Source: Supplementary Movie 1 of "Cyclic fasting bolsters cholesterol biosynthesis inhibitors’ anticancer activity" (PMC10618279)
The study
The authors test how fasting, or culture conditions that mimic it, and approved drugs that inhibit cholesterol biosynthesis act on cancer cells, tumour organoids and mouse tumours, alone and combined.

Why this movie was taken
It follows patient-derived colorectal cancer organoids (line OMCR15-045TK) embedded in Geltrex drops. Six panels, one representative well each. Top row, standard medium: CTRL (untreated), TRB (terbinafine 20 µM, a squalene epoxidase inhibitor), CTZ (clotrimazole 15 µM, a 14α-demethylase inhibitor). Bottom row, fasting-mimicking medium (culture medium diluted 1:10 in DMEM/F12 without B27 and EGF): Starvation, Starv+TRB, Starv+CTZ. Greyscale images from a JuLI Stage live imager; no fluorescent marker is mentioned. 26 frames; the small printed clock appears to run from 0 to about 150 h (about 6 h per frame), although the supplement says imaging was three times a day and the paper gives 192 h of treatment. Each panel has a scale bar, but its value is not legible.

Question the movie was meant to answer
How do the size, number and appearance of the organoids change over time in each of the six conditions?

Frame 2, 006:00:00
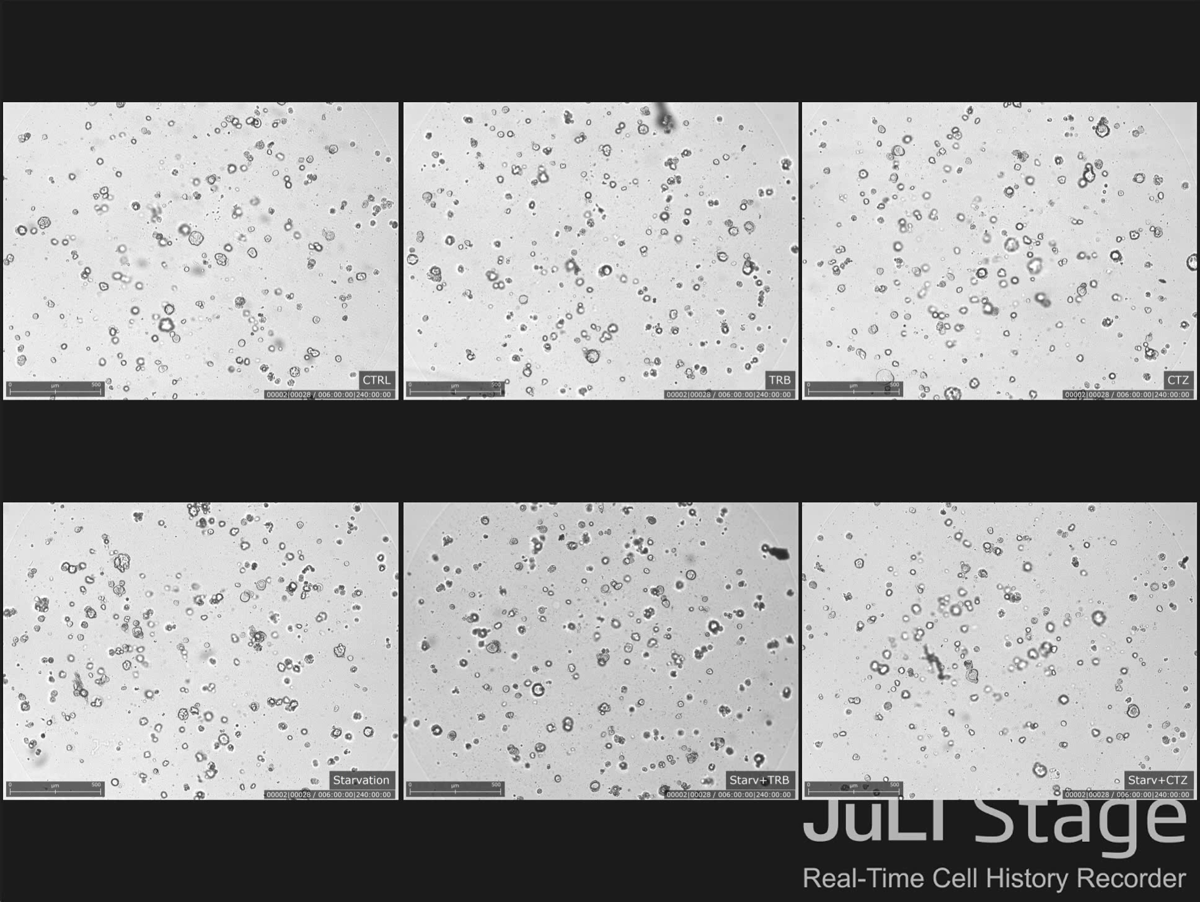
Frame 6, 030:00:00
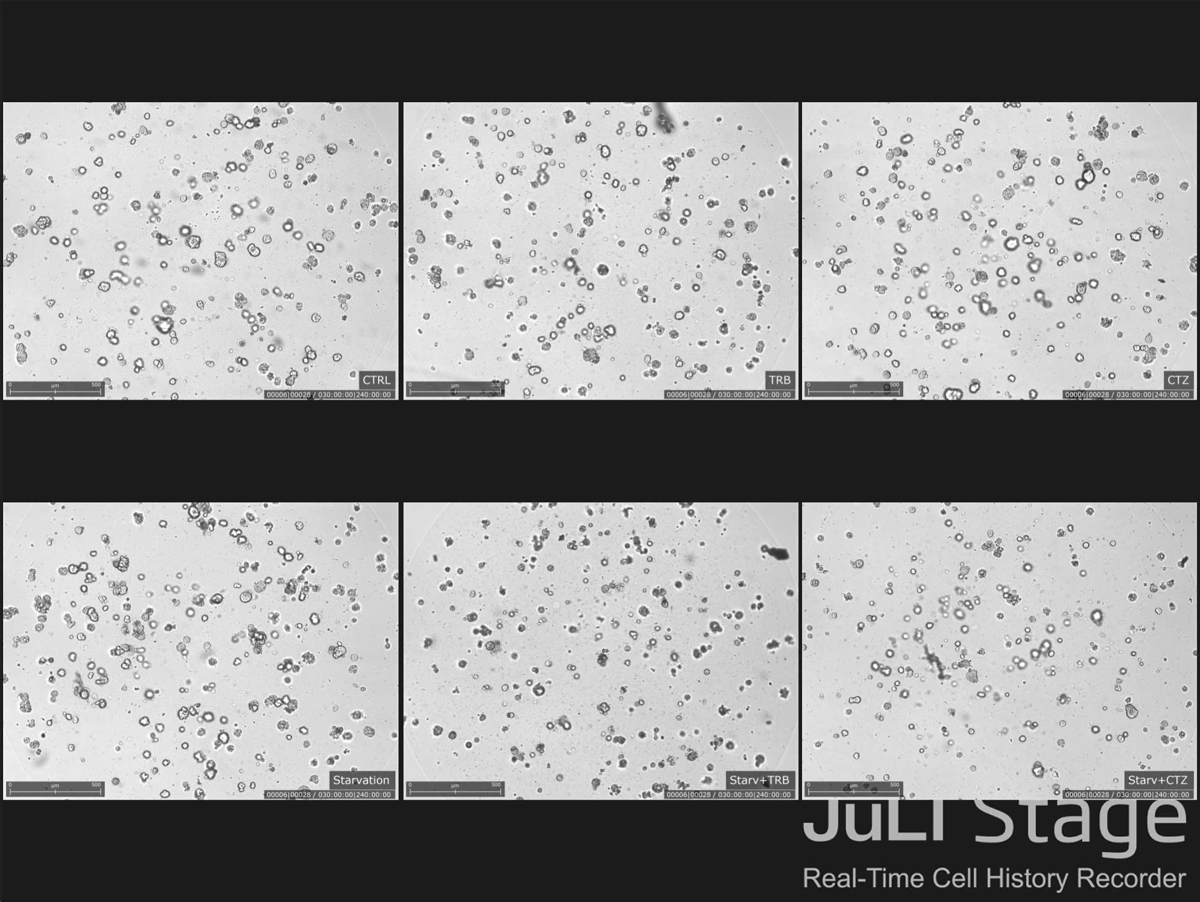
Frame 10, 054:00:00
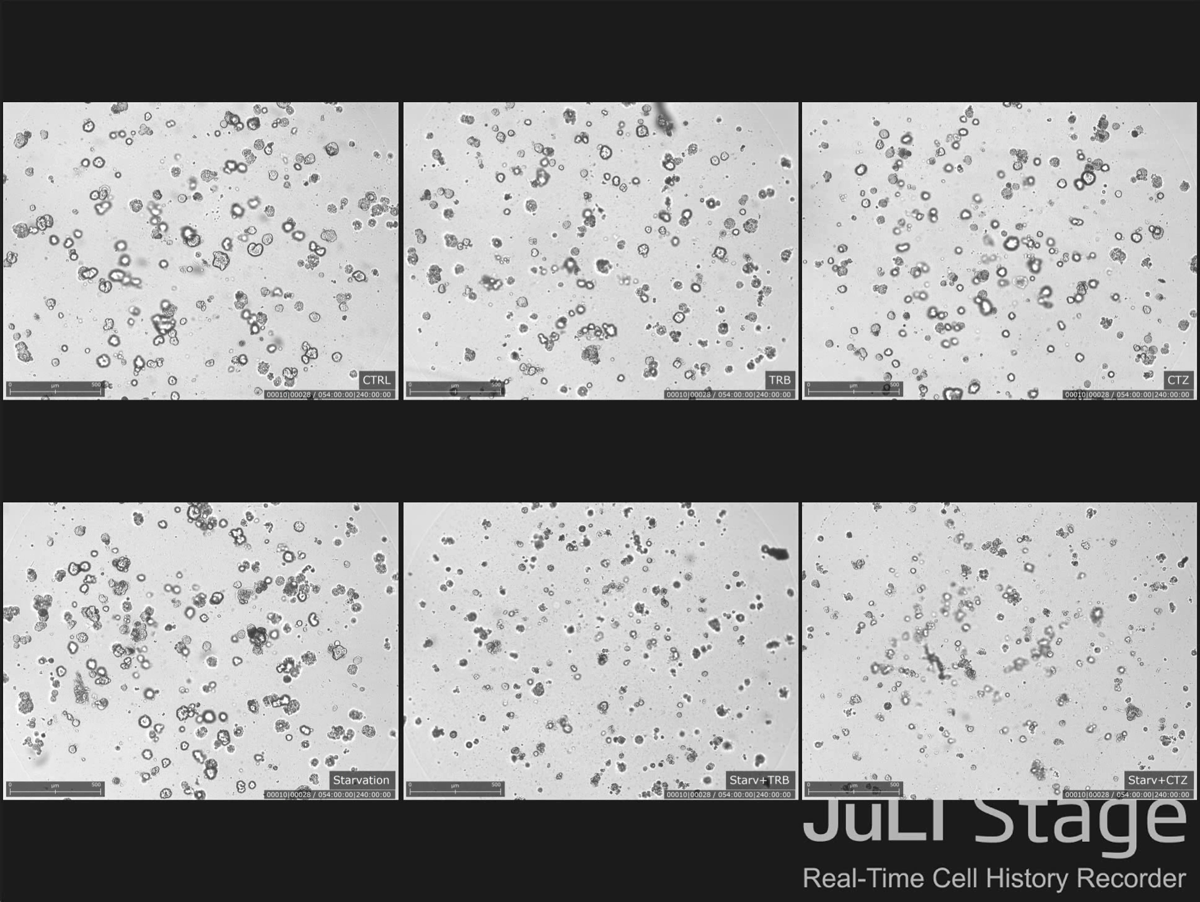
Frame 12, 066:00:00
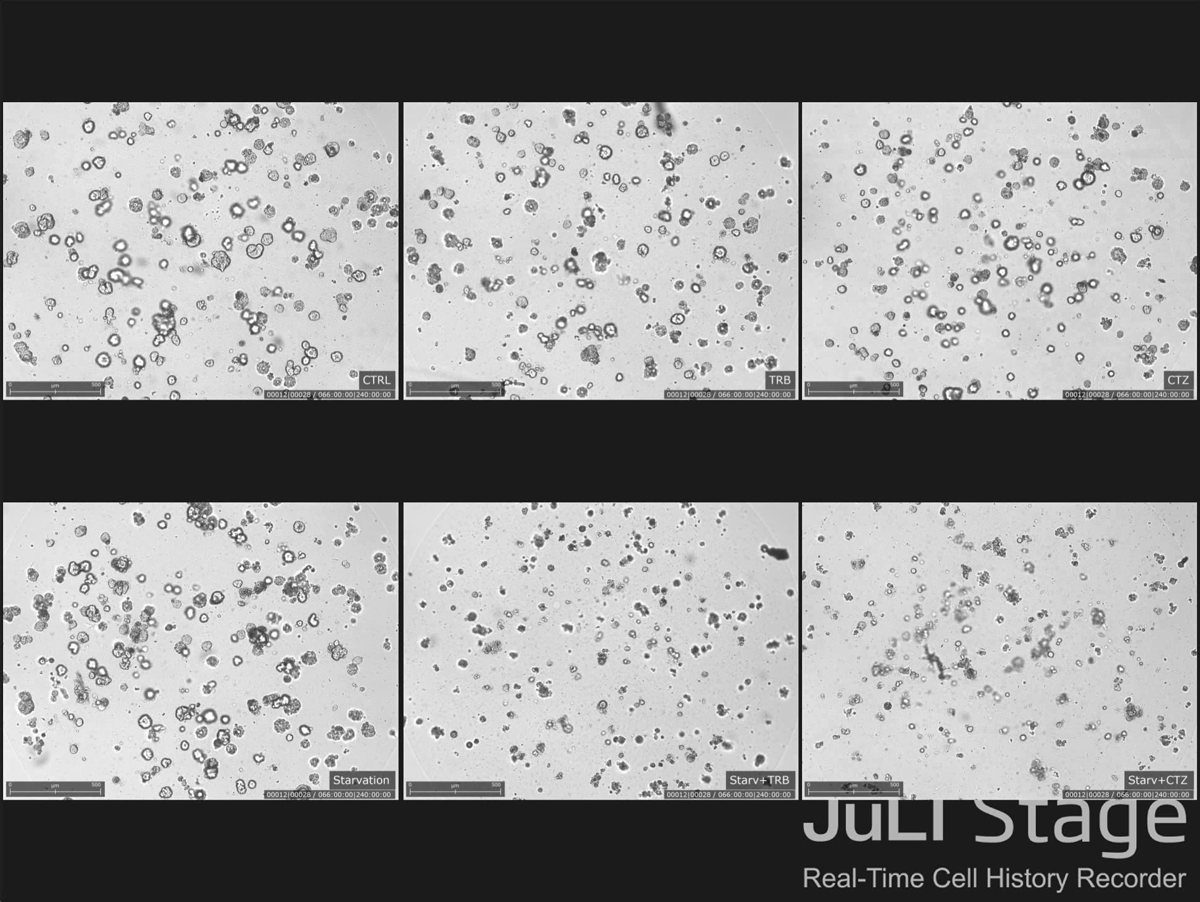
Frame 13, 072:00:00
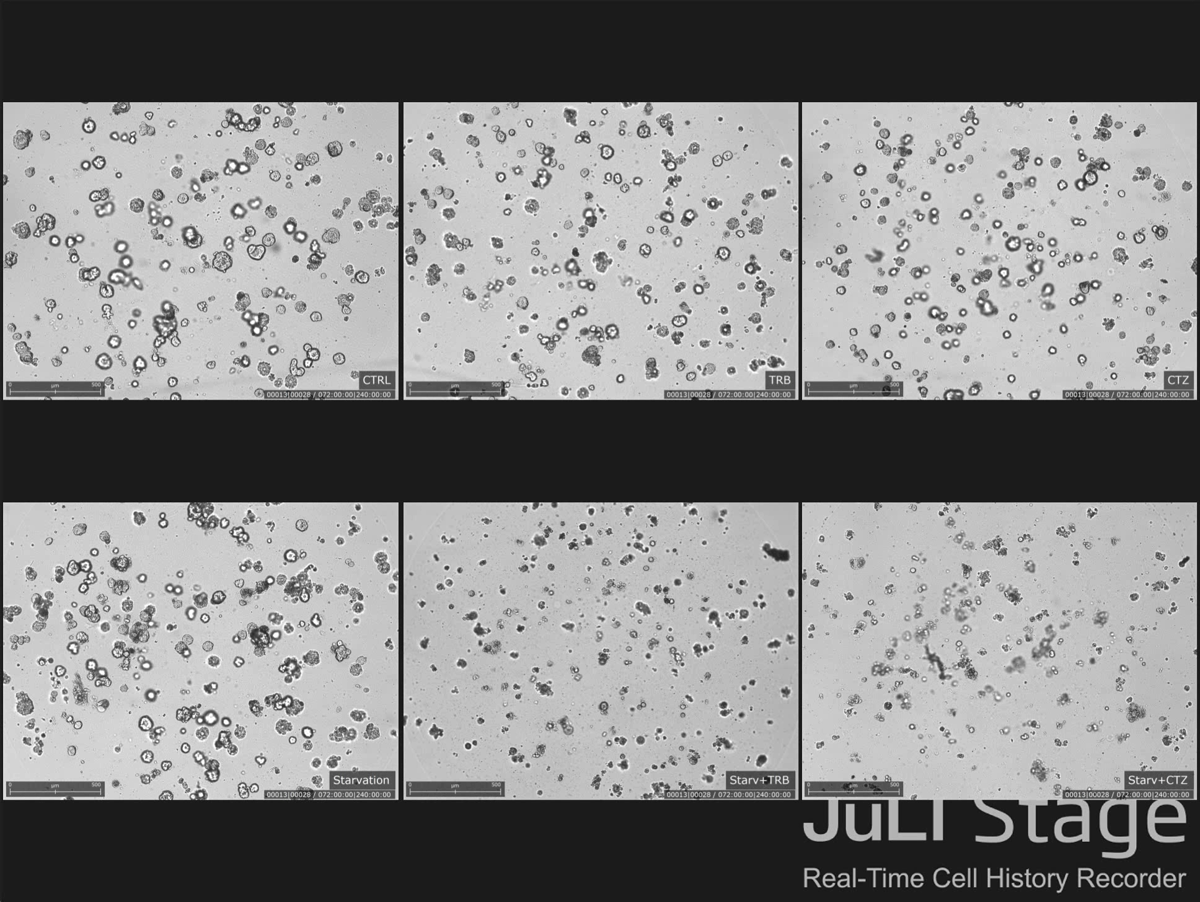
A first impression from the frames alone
The two inhibitors have opposite growth time courses in rich medium: terbinafine brakes early and then eases, clotrimazole is mild early and then stops growth. From 6 to 30 h TRB organoids gain under a fifth in area, while CTZ gains about as much as CTRL. Later the order reverses: by 96-144 h TRB gains at nearly the CTRL pace, while CTZ falls to a few per cent and then zero, with rings darkening. Endpoint images would hide this. A possible reading is that TRB cells adapt, for example through SREBP2-driven uptake and enzyme induction, while CTZ cells accumulate a deficit, toxic methylated sterols or off-target metabolic damage. Apparent plate handling near 72 and 120 h may also re-dose drug.

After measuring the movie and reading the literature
Clotrimazole slows then halts organoids; terbinafine does not
In the single well filmed per treatment, colorectal cancer organoids on clotrimazole grew slower from the second day and had mostly stopped by day six (27 of 35 followed), while most on terbinafine kept growing (25 of 30), perhaps after a small early setback.

The first reader proposed opposite time courses in rich medium: terbinafine hard early and then easing, clotrimazole mild early and then stopping growth. Two needed tests come first. Replicate wells are not available, and the early terbinafine brake failed one of my own tests: with a half-maximum contour, isolated organoids grew as in control at 6-30 h (0.25 versus 0.26 per day, p = 0.83).

The clotrimazole half holds in this well. In the last day 27 of 35 isolated organoids did not grow, against 5 of 30 with terbinafine and 5 of 15 in control. Clotrimazole grew slower than terbinafine in all five 24 h windows from 30 h. Against control it differed in three of six windows only; control samples are small because organoids merge. Total area slides from 0.20 to 0.02 per day, but isolated organoids show a plateau near 0.1 and then a stop close to the plate handling at 120 h. Handling may have contributed, though slowing began by 30-54 h and terbinafine, handled alike, did not stop. Darkening is as strong with terbinafine.

The terbinafine half is weak. Total area shows a setback at 6-18 h (0.04, against 0.13 in control and 0.10 with clotrimazole); by 6-30 h the two drugs overlap. Some terbinafine organoids turn from bright cysts to granular bodies then, and the bright fraction falls only in that well, so the setback may be partly optical or a lumen change. The later easing is largely a ratio effect: terbinafine's own area rate is roughly level, lower again on the last day, while control slows from 0.27 to 0.17, as reported for colon organoids.

Fig. 1g of the source, in three replicates, shows the drugs together until about day 4 and apart later. It does not show the early order, and clotrimazole still grows slightly at the end. The late divergence is thus already plotted. A delayed growth collapse at about four days with another azole, itraconazole, is published in three colorectal patient lines (PMC6028508).

What is seen is that clotrimazole slows and then halts most organoids in one well, while terbinafine does so little. The crossing of the two courses is unproven, and adaptation, toxic sterols, metabolic damage and re-dosing are all untested. The next step is growth-rate analysis of the ten existing wells per condition, using volume or nuclear counts.

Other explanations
1. Ratio effect: the control slows (0.27 to 0.17) so a level TRB rate looks like recovery. FOR: TRB total-area rate is 0.11-0.19 with no sustained rise; control objects merge (128 to 57); colon organoid growth is Gompertz-like (PMC11324155). AGAINST: with fixed thresholds isolated TRB organoids rise between 6-30 and 30-54 h (0.147 to 0.251). 0.65.

2. Optical cause of the early TRB brake: bright cysts turn granular, and thresholds read rim contrast. FOR: no deficit at half-maximum; the bright-interior fraction falls 0.68 to 0.53 in TRB over 6-30 h, but is flat in CTRL (0.49 to 0.51) and CTZ (0.64 to 0.65); examples in a check. AGAINST: total area shows the deficit at four thresholds. The change could itself be biology (lumen collapse). 0.5.

3. Handling or re-dosing at about 72 and 120 h. FOR: jumps at frames 13 and 21; isolated CTZ plateaus near 0.1, then is about zero from 126 h. AGAINST: CTZ was already slower by 30-54 h; TRB does not stop after the same handling; total area declines before it. No medium renewal stated in the Methods passages read. Sole cause of all CTZ slowing 0.05; contributor to the final stop 0.45.

4. Terbinafine loss or degradation: needs drug assay, not testable. 0.2.

5. SREBP2 or uptake adaptation: needs expression data, not testable. Early and later growth of the same TRB organoids are uncorrelated (r = -0.08, n 14), which neither supports nor excludes it. 0.1.

6. Selection of less sensitive organoids: non-growing fraction in TRB falls from 7 of 28 to 2 of 42 between the 6 h and 78 h windows, but these are different, noise-sensitive samples. 0.1.

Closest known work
Nearest: PMC6028508 (opened by keyword). Itraconazole, also an azole, in mouse organoids and three human colorectal patient lines: growth collapse about 4 days into treatment, no recovery after washout, ascribed to Wnt and hedgehog inhibition and senescence. Same: delayed azole arrest of colorectal organoids. Differs: drug, dose, collapse rather than plateau, no terbinafine. Left as new: only the 6 h time resolution and the possible brief terbinafine setback, which is unproven.

PMC10618279 (source, opened): plots the late divergence of the same treatments.

PMC10496509 (opened by keyword): terbinafine lowers colorectal cell-line viability at 96 h; 200 h impedance method; no early brake then recovery in the passages read.

PMC3275602 (opened by keyword): clotrimazole inhibits breast-cell proliferation and glycolysis at 24 h, mostly at higher doses.

PMC11324155 (opened by keyword): Gompertz growth of colon organoids, which can explain control slowing.

PMC10968169 and PMC6277434 (search openings only): feedback upregulation of HMGCR by statins.

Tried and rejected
Halo-inclusive segmentation hid the early TRB deficit in isolated organoids, so dark-only thresholds, a half-maximum contour and tile sums were compared; they disagree for early TRB and agree for the CTZ end stop. My earlier reading of a smooth CTZ slide is narrowed: isolated organoids show a plateau and then a stop. My earlier statement that CTZ was a quarter below control on day 1 is narrowed to a point estimate. CTZ-specific darkening rejected (TRB darkens as much). Stage drift rejected. Handling as sole cause rejected; as contributor to the final stop, kept. One tracking run gave no output, one script failed on an import, one clock crop missed. Control for the method: the same tracking gives about zero growth in the starvation-plus-drug wells over most windows and clear growth in CTRL and Starvation. Not run: half-maximum analysis of starvation-plus-drug wells and manual outlining.

